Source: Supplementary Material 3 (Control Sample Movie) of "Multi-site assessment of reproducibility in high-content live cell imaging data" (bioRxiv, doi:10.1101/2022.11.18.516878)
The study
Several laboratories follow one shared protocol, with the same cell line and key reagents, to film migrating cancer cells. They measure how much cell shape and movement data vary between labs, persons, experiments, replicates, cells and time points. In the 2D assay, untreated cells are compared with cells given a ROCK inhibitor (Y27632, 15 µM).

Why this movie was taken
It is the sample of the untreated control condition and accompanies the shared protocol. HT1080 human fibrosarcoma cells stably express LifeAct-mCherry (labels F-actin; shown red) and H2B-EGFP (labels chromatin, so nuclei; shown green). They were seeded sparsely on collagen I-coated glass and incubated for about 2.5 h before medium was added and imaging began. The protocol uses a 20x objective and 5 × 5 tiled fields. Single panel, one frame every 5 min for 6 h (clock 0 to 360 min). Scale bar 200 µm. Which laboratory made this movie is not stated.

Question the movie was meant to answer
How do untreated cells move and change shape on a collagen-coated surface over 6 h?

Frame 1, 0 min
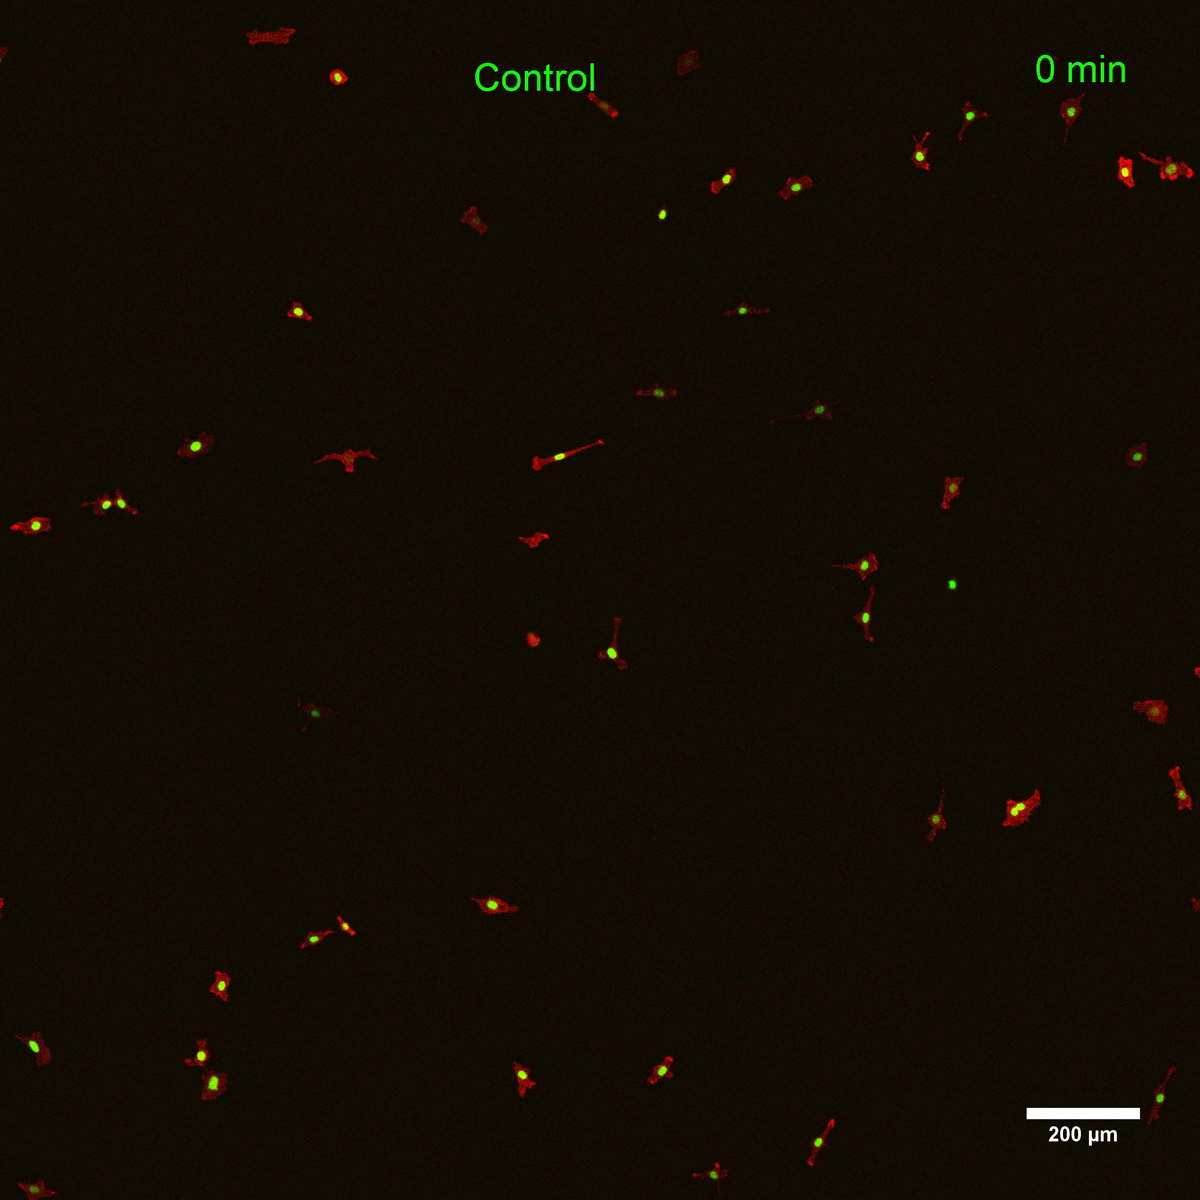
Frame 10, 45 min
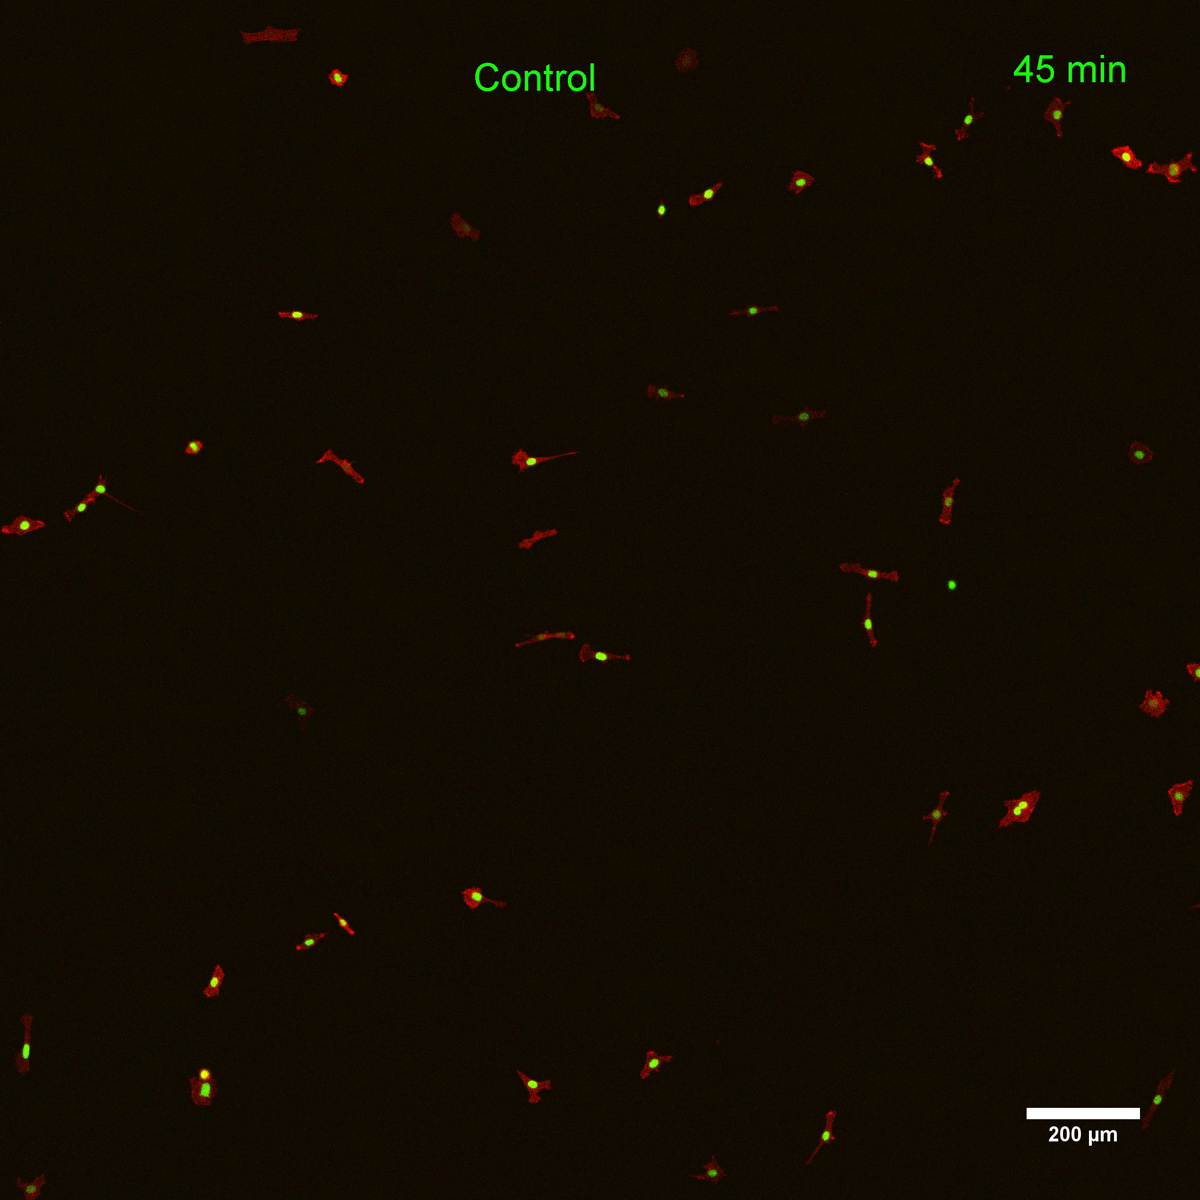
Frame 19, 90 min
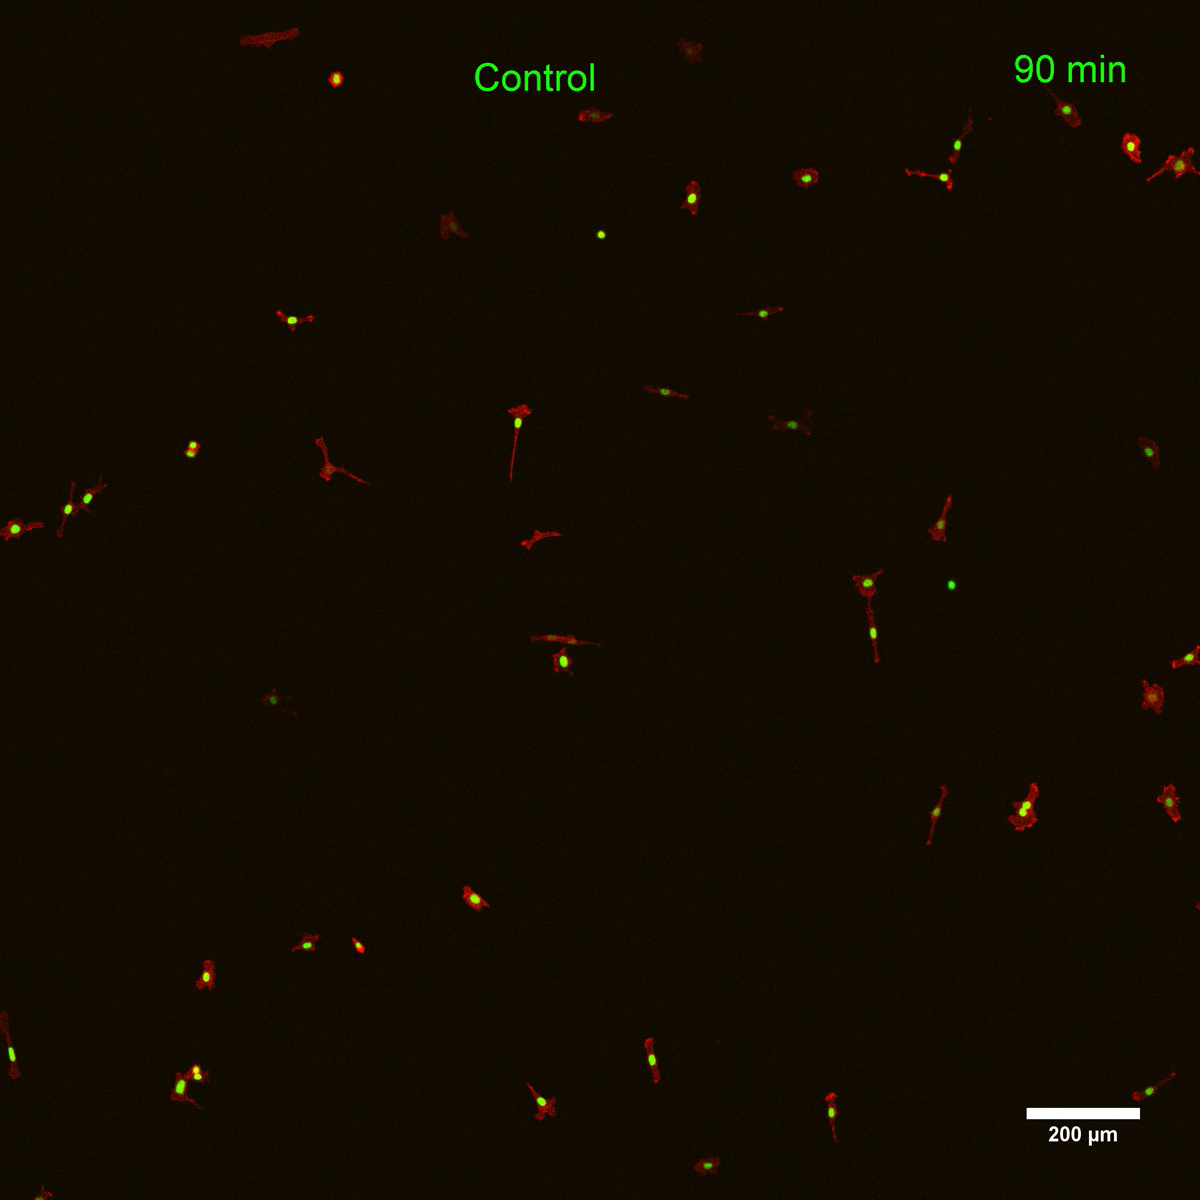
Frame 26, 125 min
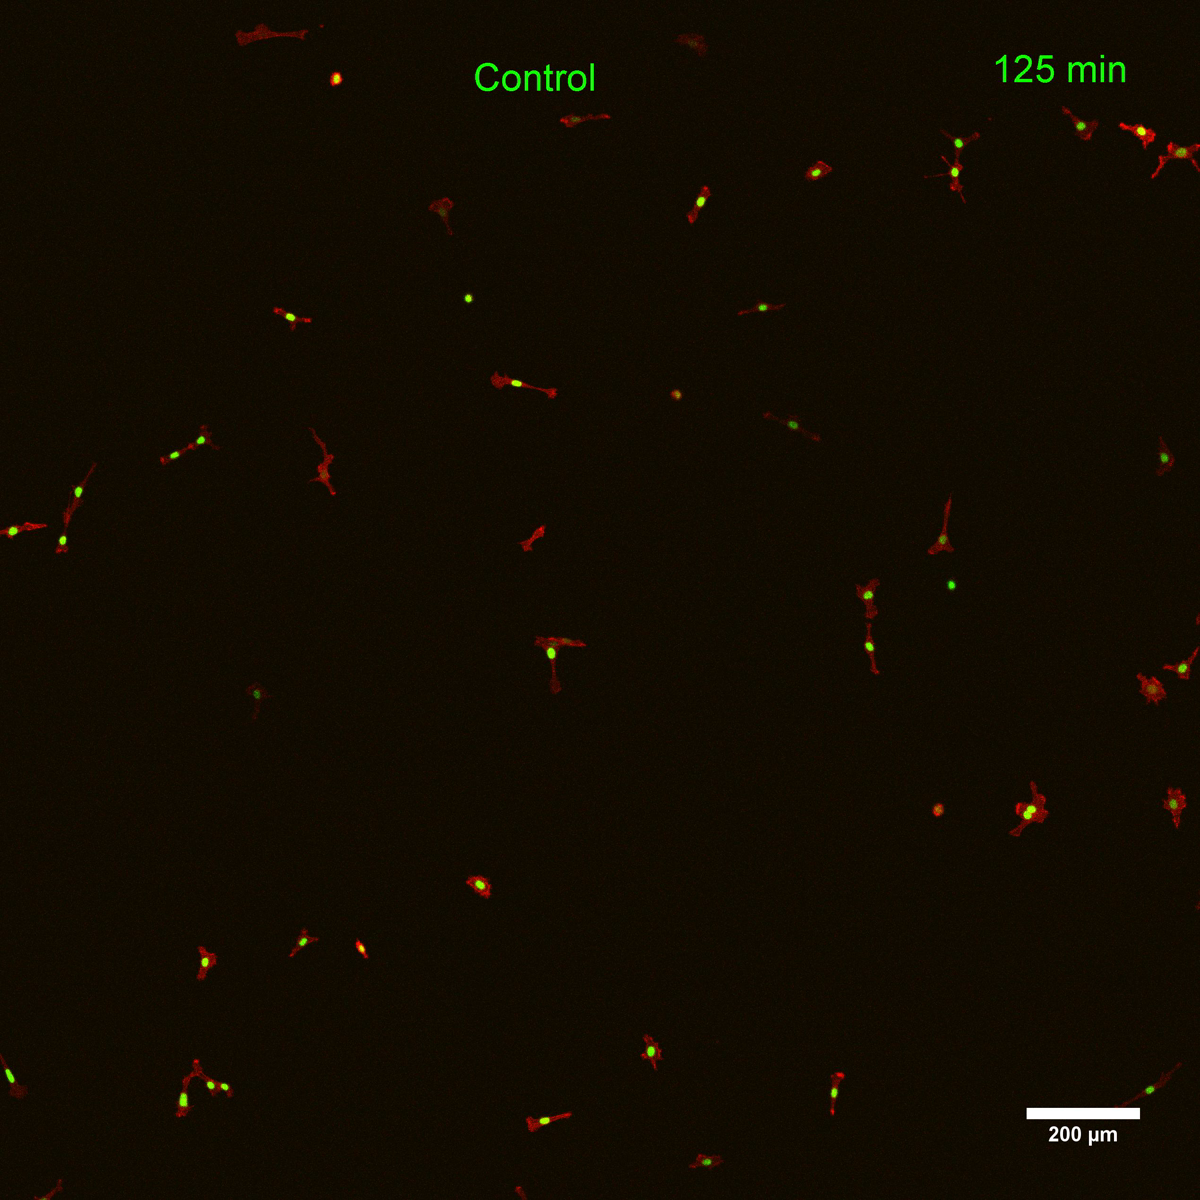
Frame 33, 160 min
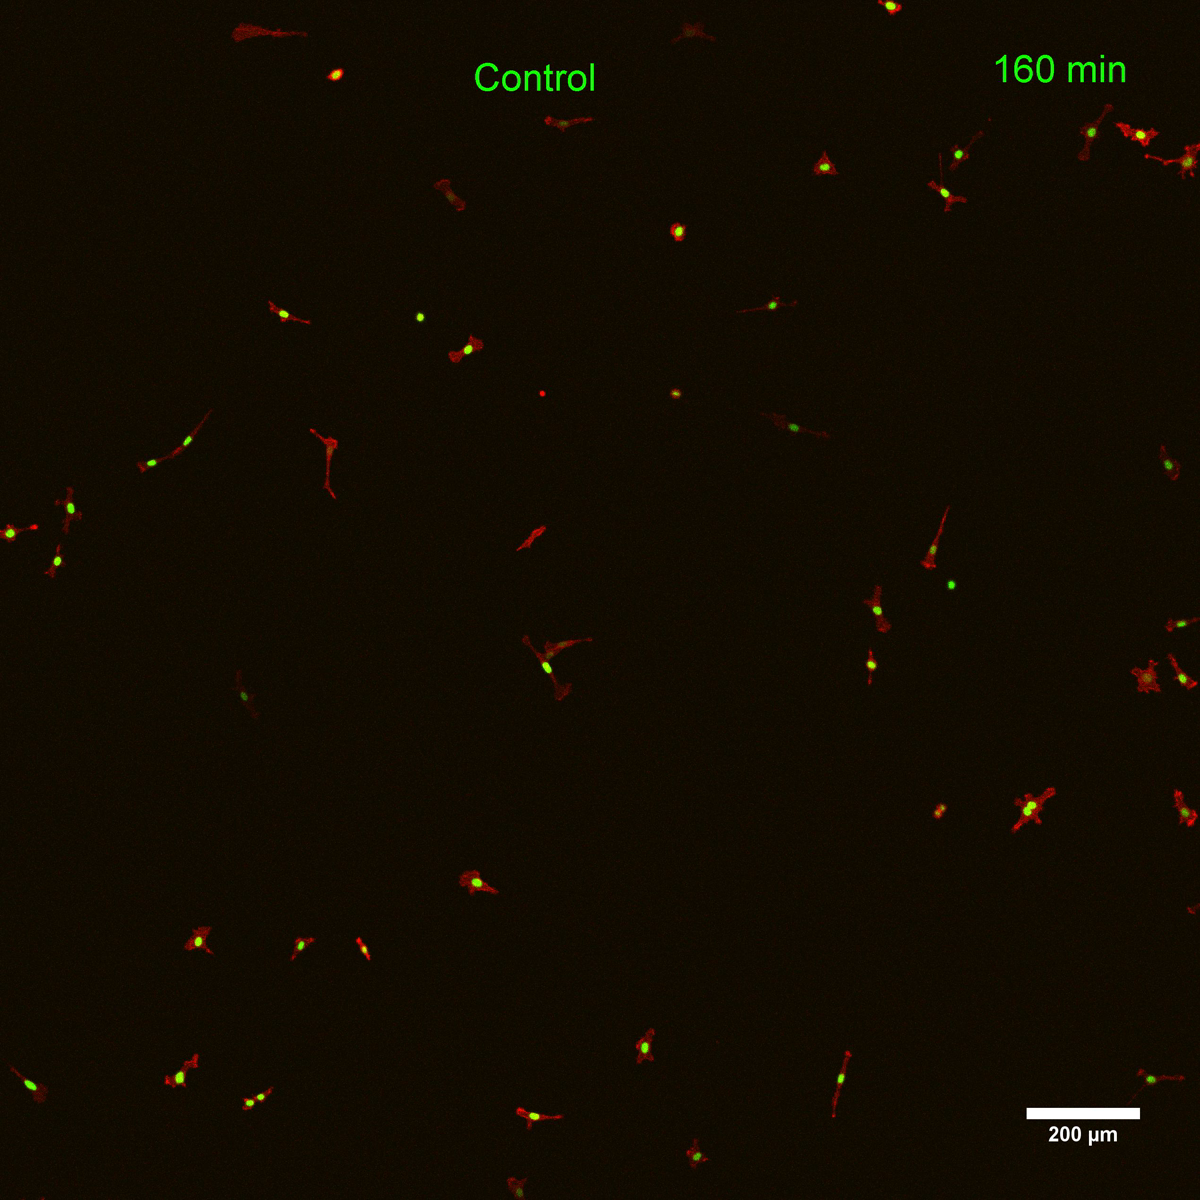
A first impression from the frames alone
A small spindle cell seems to shorten and re-extend several times, roughly every 30 min, before rounding for good. In the close-ups this cell alternates between a thin rod and a short, bright body while its nucleus shifts little. It looks short near 30, 60, 90 and 125-130 min, re-elongates between these times, and becomes a sphere by about 205 min. It tries to lengthen once more near 245 min, then rounds again. The notes treat its rounding as a single event. A slow contraction-extension cycle that ends in failed respreading is an inference. It could reflect periodic RhoA-ROCK-myosin contraction against weak adhesions, so that each respreading depends on adhesions re-forming. Random retraction, or sampling about every 10 min in the sheets, could look periodic with so few cycles.

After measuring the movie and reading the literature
Spindle cell lengthens, snaps short, then rounds up
One small cancer cell on collagen stretches and snaps short three times about 30 minutes apart, each time letting go mainly at one end and shifting its nucleus toward the other, before the pattern turns irregular and it rounds up; stretch-and-snap crawling like this is already known in other cells.

What fails first: the claimed 30 min rhythm rests on three large collapses in one cell. A model with memoryless collapses matches its autocorrelation with p 0.003-0.005, which becomes 0.09-0.19 after allowing for 28-40 cells. No second control movie exists, and no adhesion, myosin or Rho signal was filmed, so cause is untested.

What is seen: in the 5 min frames a thin LifeAct-bright spindle alternates with a short body. Length falls from 58 to 44 µm at 25 min, 51 to 33 at 55 min and 54 to 31 at 85 min; a smaller drop follows at 125 min, then irregular dips, rounding from 195 min, and one brief re-extension at 250 min. Total LifeAct falls much less than length and other cells do not shorten in step, so focus or a stage disturbance is a poor explanation. A tile seam near y 960 makes small dips after about 95 min uncertain, but the first three collapses are clear of it.

The cell does not pulse in place. In 4 of 4 major collapses one end is lost while the other holds, and the nucleus moves away from the lost end by 16, 20, 17 and 5 µm. The first goes northwest, the next three southeast. Regrowth is mainly at the southeast end in 3 of 4 cycles, and the cell travels about 70 µm by 240 min. This is stick-slip crawling.

The recoil is wider than this cell: in 28 of 35 control cells the nucleus moves farther from the retracted end at collapses than in ordinary steps (excess 3.8 µm, CI 2.3-5.4). Under ROCK inhibitor the excess is absent (0.4 µm, CI -0.7 to 1.5) although collapses are frequent. This fits contractility-dependent recoil, but it is one movie per condition and the inhibited cells are branched. Rhythmic traces number 3 of 28 in control and 0 of 39 under inhibitor, not significant (p 0.07). One control neighbour is more convincingly rhythmic, every 40-45 min for much of the film.

The source paper plots smoothed replicate curves and does not report this. The nearest paper opened describes MDA-MB-231 movement cycles of about 45 min ending in tail retraction, with tail retraction lost under Y-27632; oscillating-rear states are reviewed for lanes. What is left is one HT1080 example on open collagen. The deciding test is 30-60 s imaging of adhesions and length in many control cells.

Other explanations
1. Irregular end-retraction looking periodic by chance (0.6 for the rhythm; compatible with stick-slip). For: three regular intervals only; corrected p 0.09-0.19; collapse intervals in all control cells are broad (median 30 min, quartiles 15-52); 25 of 28 control traces not rhythmic at p<0.01. Against: AR(1) surrogates rarely match it, and two other control cells pass p<0.01.
2. RhoA-ROCK contraction pulses against weak adhesions, in place (first reader; 0.1 as stated). Against: collapses are one-sided and the nucleus moves; abrupt length loss is frequent under ROCK inhibitor. For a weaker form, that contractility drives the recoil: excess recoil 3.8 µm in control against 0.4 under inhibitor, one movie each, shapes differ.
3. Rotation, focus or field-wide disturbance (0.03). Against: LifeAct sum nearly kept, other cells do not shorten in step.
4. Tile seam at y 960 (0.05 for the main collapses). The cell is clear of it at the first three; it may affect the smaller later dips.
5. Sampling every 10 min in the sheets: excluded by all 5 min frames.
6. Rounding is mitosis (0.03). Against: no division in 160 min, with one brief re-extension. Loss of adhesion or early death in serum-free medium is possible and untested.

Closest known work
Nearest: PMC7380942 (opened). MDA-MB-231 cells show movement cycles of about 45 min ending in tail retraction; RhoA waves reach the rear; with Y-27632 the cell loses the ability to retract its tail. Same: elongation then tail retraction, similar cycle time. Differs: cell line, Rho measured, no single-cell length series ending in rounding.
PMC11062138 (opened): review of 1D lanes; moving and spread oscillatory states with back or both ends oscillating, noisy oscillations, spontaneous state changes; cites periodic motion of zyxin-depleted HT1080. Differs: confined lanes.
PMC3069105 (opened): glioma stick-slip with a measured and modelled rear-retraction period. Differs: gels, other cells.
PMC10881163 (opened): fibroblasts show irregular, abrupt tail retraction; supports the non-rhythmic rival.
PMC3086868 (opened): keratocyte shape against adhesion strength; loosely related.
PMC6941913 (Hennig 2020, stick-slip on lines): could not be opened.
Left as new: only the example itself, unmodified HT1080 on open collagen, with strokes ending in rounding.

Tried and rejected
- Field-wide disturbance every 30 min: other cells' median length change is about 0.
- A shared 30 min period: intervals broad, lags differ between the rhythmic cells.
- Significance of this cell's rhythm after correction: not reached, 0.09-0.19.
- Control against inhibitor in rhythmic traces: Fisher p 0.07.
- Collapse absent under ROCK inhibitor: rejected.
- Recoil at collapse as a feature of both movies: rejected; present in control, absent under inhibitor.
- My earlier statement that dips persist identically at four thresholds: narrowed, since timing shifts at threshold 120.
- The rear always stays put while the front extends: narrowed to 3 of 4 cycles.
- Automatic tracks may include debris, touching and branched cells; counts are approximate. This cell's rhythm was tested on frames 1-39 only, leaving out the rounded phase, which favours rhythm.

